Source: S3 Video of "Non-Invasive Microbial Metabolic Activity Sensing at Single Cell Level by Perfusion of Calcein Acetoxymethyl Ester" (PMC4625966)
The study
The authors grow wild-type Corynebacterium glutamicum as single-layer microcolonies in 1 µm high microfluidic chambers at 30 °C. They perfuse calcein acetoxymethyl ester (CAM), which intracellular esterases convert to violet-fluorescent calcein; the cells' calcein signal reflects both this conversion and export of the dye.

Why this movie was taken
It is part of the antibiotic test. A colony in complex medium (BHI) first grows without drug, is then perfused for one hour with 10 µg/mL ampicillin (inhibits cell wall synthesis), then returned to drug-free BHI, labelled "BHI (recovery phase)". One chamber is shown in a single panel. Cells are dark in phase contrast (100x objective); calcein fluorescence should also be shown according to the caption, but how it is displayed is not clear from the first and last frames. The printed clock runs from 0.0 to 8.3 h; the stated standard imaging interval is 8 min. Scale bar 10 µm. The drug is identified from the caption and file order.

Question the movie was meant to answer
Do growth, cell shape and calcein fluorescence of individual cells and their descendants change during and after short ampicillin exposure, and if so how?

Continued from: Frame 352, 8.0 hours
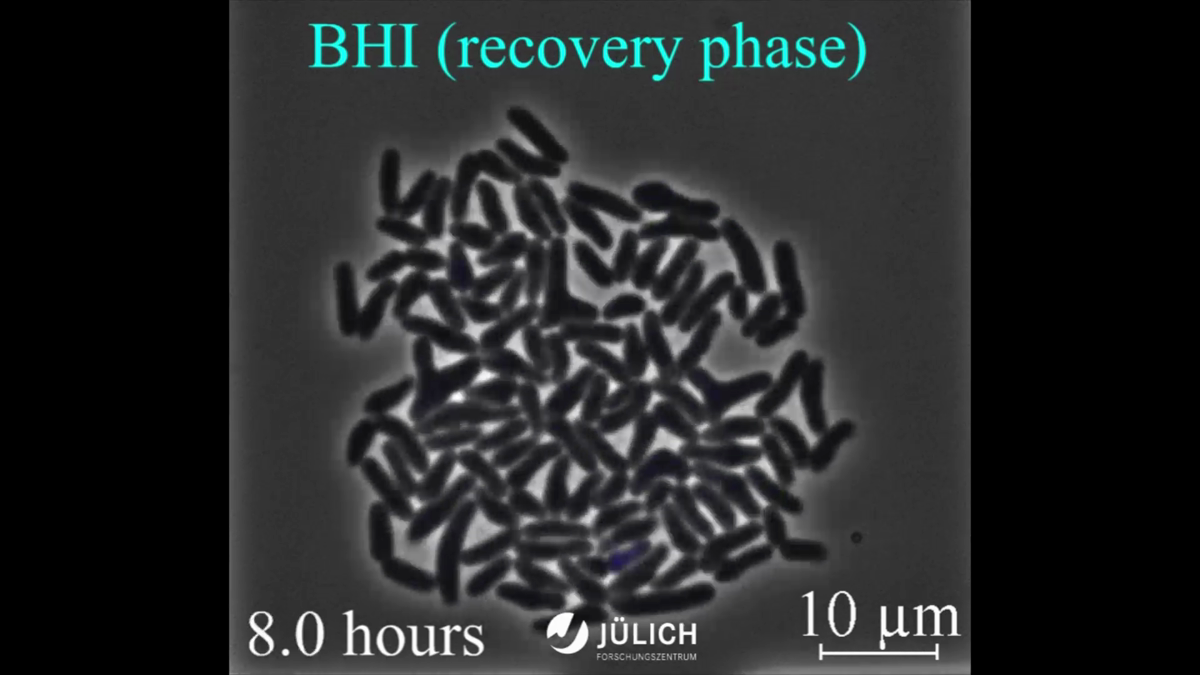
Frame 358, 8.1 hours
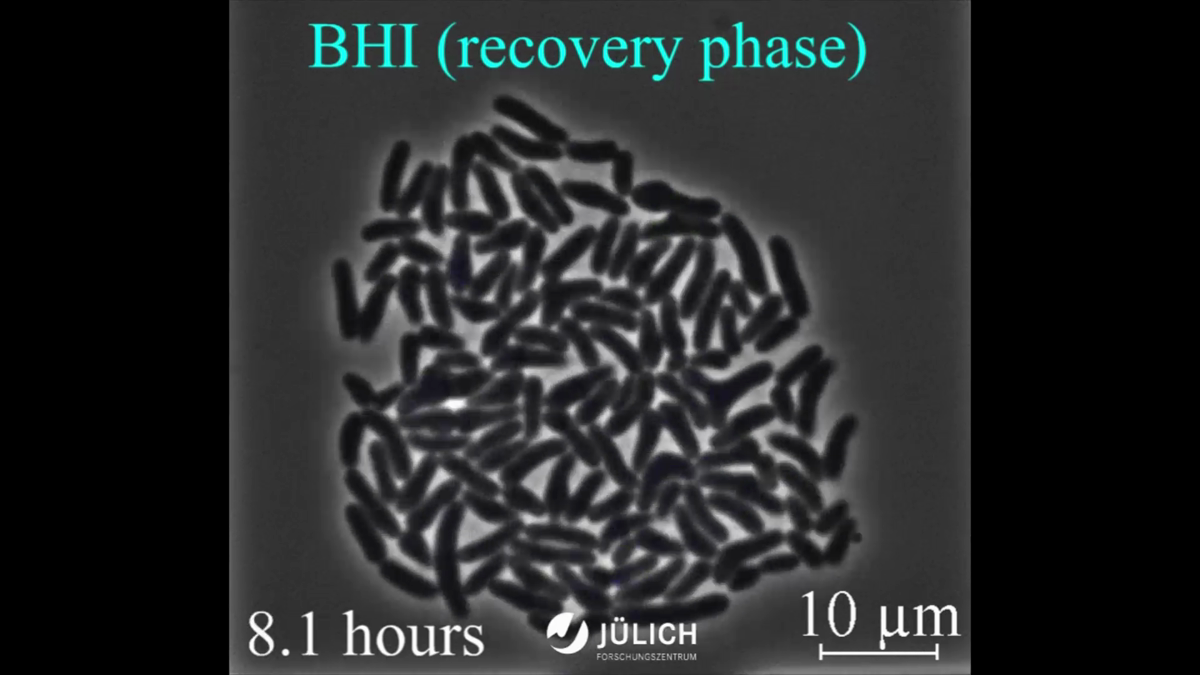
The recovering cells keep dividing, and their snapping turns stored envelope tension into a rearrangement of the colony. Within this one imaging step, the upper rod of the V beside the original upper pair appears to fold into a sharply angled pair at the outer edge. The short rod left of the forked core also bends in two, and an arm of the inverted V on the opposite flank splits. As daughters swing and neighbours push in, the large interior gap closes.

The left forked core now seems to have lost its upright arm, leaving a flatter body. The L-shaped core has either shed its upright arm or turned on its side as the gap collapsed; crowding makes these hard to separate. The wedge-shaped and arched bodies persist.

The brightest small cell near the lower margin loses nearly all its calcein, too abruptly for dilution alone; rapid export or leakage is more likely. The upper pair barely changes in this step: the club-shaped arm keeps its broad outer pole, and neither arm shows a septum or division.

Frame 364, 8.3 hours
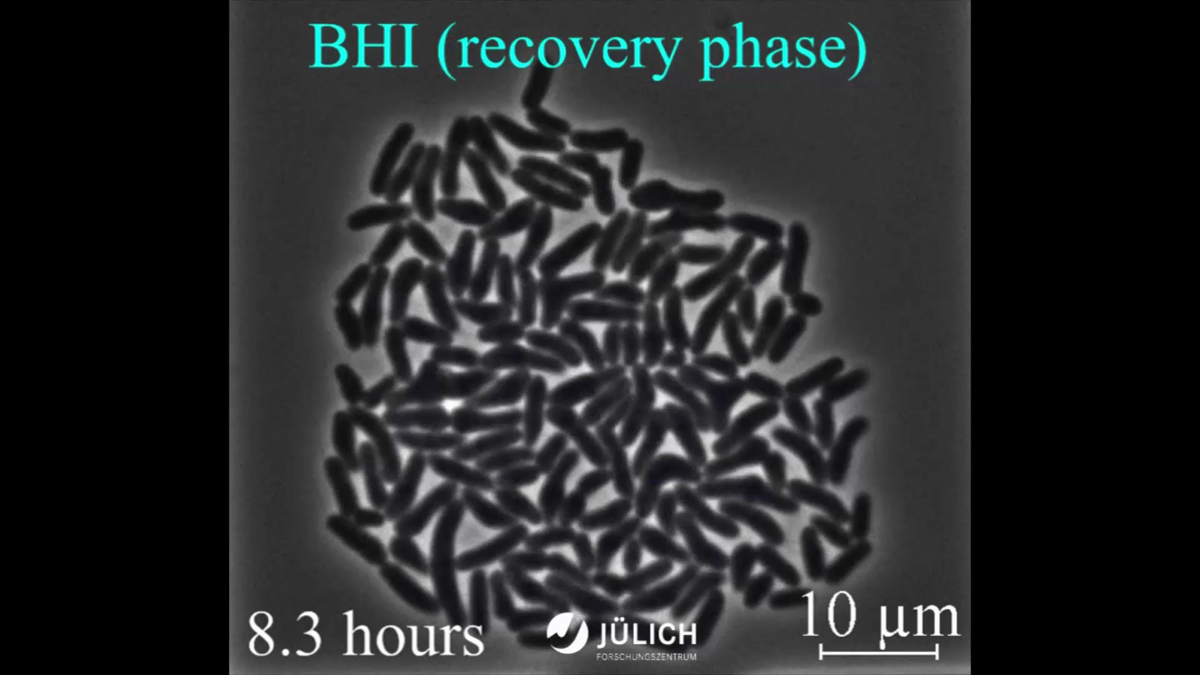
The recovering lineages are still dividing vigorously at the end, and another drug-deformed cell is trimmed. The long arm of the Y-shaped core, on the flank opposite the left edge, separates as a smooth rod. The blunt body left behind again fits new polar wall dividing normally while old, misshapen wall persists, as it does in the arched cell. The outermost top rod snaps into a sharp angle, and the outer arm of the upper-left V folds into two short rods. On the opposite flank, an upright rod divides unequally into about 6 and 2 µm pieces, so septum placement still varies.

Calcein is faint nearly everywhere, as in the growing founders, which suggests export and dilution again keep pace with conversion. The upper pair has still not divided six hours after washout. Its bumped arm has not lengthened since about 4 h, but the other has gone from 5.8 to 7.4 µm since 6.7 h and carries a bulbous pole about 2.3 µm wide, so wall synthesis has returned there without septation. Of eight treated cells, four founded dividing lineages, and the calcein each cell held during arrest did not reliably predict which.

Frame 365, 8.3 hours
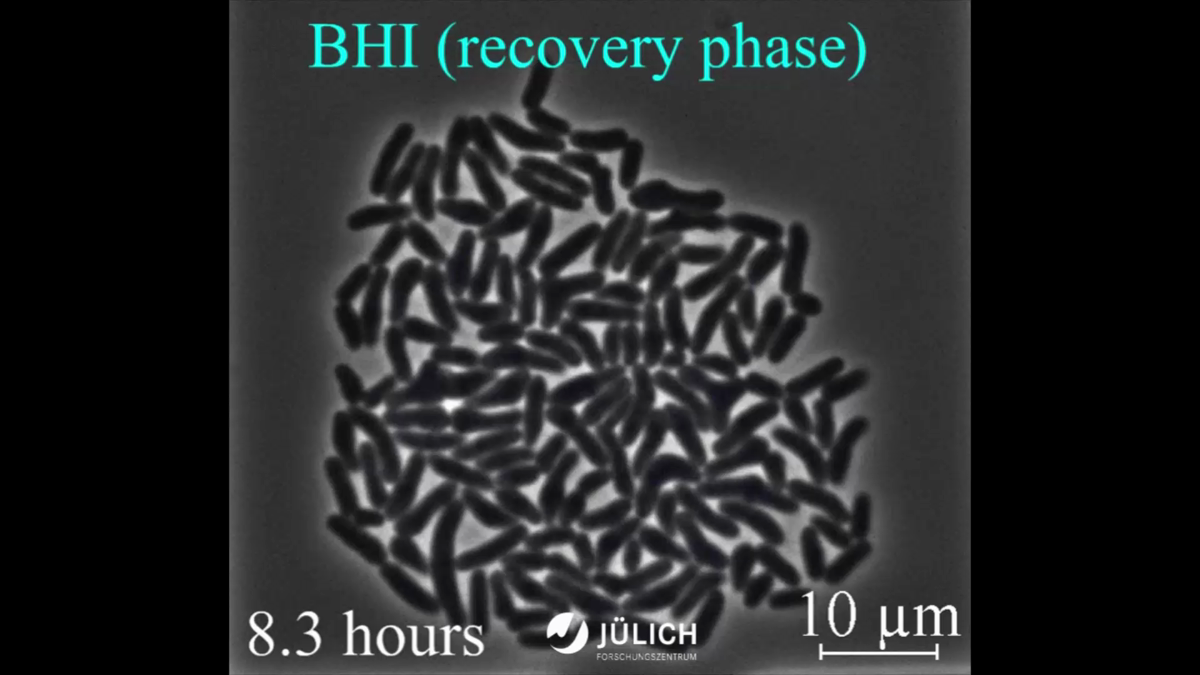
The colony does not visibly change. No cell lengthens, snaps, moves or gains calcein, and the clock still reads 8.3 h, so this is probably the final image held rather than a pause in growth. The lack of change therefore says nothing new about division rate or about the undivided upper pair.

The colony's end state still shows the drug's lasting mark. Smooth, nearly unlabelled rods make up most of it, while a few arched, triangular, forked and club-shaped bodies remain among them. That mixture fits recovery by new polar growth and division around inherited misshapen wall. Whether those bodies would eventually be diluted out, or the slowly swelling upper pair would ever divide, lies beyond this movie.

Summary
*C. glutamicum* grows by inserting wall at its poles and divides by septation followed by snapping, so ampicillin's block on wall crosslinking should stop both. Two founders become six cells in drug-free BHI by 1.0 h, with only faint, passing calcein. During the pulse (about 1.0 to 2.1 h) two last divisions finish, giving eight cells; elongation then nearly stops by about 1.4 h without bulging or bursting, and calcein rises. After washout some cells lengthen very slowly, by 5 to 10% in the first hour, probably while active penicillin-binding proteins are restored, and their calcein levels diverge. From about 3.9 h growth accelerates in four cells, at least three of them branching or forming misshapen bodies. From 5.1 h their arms divide into smooth rods, giving about 40 cells by 6.7 h and well over 100 by 8.3 h, mostly faintly labelled. Misshapen cores persist, probably because old wall is inherited rather than remodelled. Of the other four cells, an upper pair regrows briefly, stops at about 4.0 h and never divides, though one of its arms slowly lengthens and swells after 6.7 h. A pale flank cell thins and stays inert, and the shortest, empty since 1.8 h, is lost from the colony around 5.4 h.

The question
Yes, all three change, but the movie answers only partly. Growth stops reversibly: eight cells persist at 3.1 h, four later found dividing lineages, and their descendants fill the colony by 8.3 h. Shape changes mainly during recovery, with swelling and side bumps from 3.9 h and branches soon after; by 6.7 h most descendants are normal rods beside deformed cores. Calcein rises from 1.3 to 1.6 h, varies between sisters (3.1 h), then becomes faint in most growing cells (7.7 and 8.3 h). Lasting loss of dye with narrowing marked the two cells that never regrew, but the level held by the rest did not predict regrowth. Drug-free BHI colonies in the same study also change brightness over hours, so the calcein changes cannot be assigned to the drug alone. One colony cannot establish frequencies or separate esterase activity from CAM entry, export, leakage and dilution, and crowding makes late lineages uncertain.

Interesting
Branching follows drug removal rather than exposure. DivIVA gathers at septa in this species (PMC8872289), so stalled septa may become extra poles. The branching is clear, the mechanism a guess. Fluorescent DivIVA and FtsZ with D-amino-acid labelling would show whether branches start at old division sites.

Calcein loss can be reversible or lasting, and cell size may tell which. The upright central cell brightens at 2.3 h, is nearly empty by 2.7 h with its width unchanged, relabels and regrows by 4.5 h. Its sister loses dye and width together at 1.8 h and never recovers. I am fairly sure of the sequence, not the cause. Propidium iodide, pulsed CAM and exporter mutants or inhibitors could separate membrane damage from changing export.

The upper pair's regrowth aborts. The oblique cell lengthens and bulges at the side by 3.9 h, then both arms stop as their calcein vanishes; label returns later, and from 6.7 h the upright arm grows from 5.8 to 7.4 µm into a club without dividing. Elongation and metabolism may thus outlast or return without the capacity to septate, perhaps because a damaged pole cannot shape new wall. The arrest and swelling are clear; their cause is not. Longer recovery with ATP and membrane-potential reporters, across many pairs tracked by cycle stage, would test this.

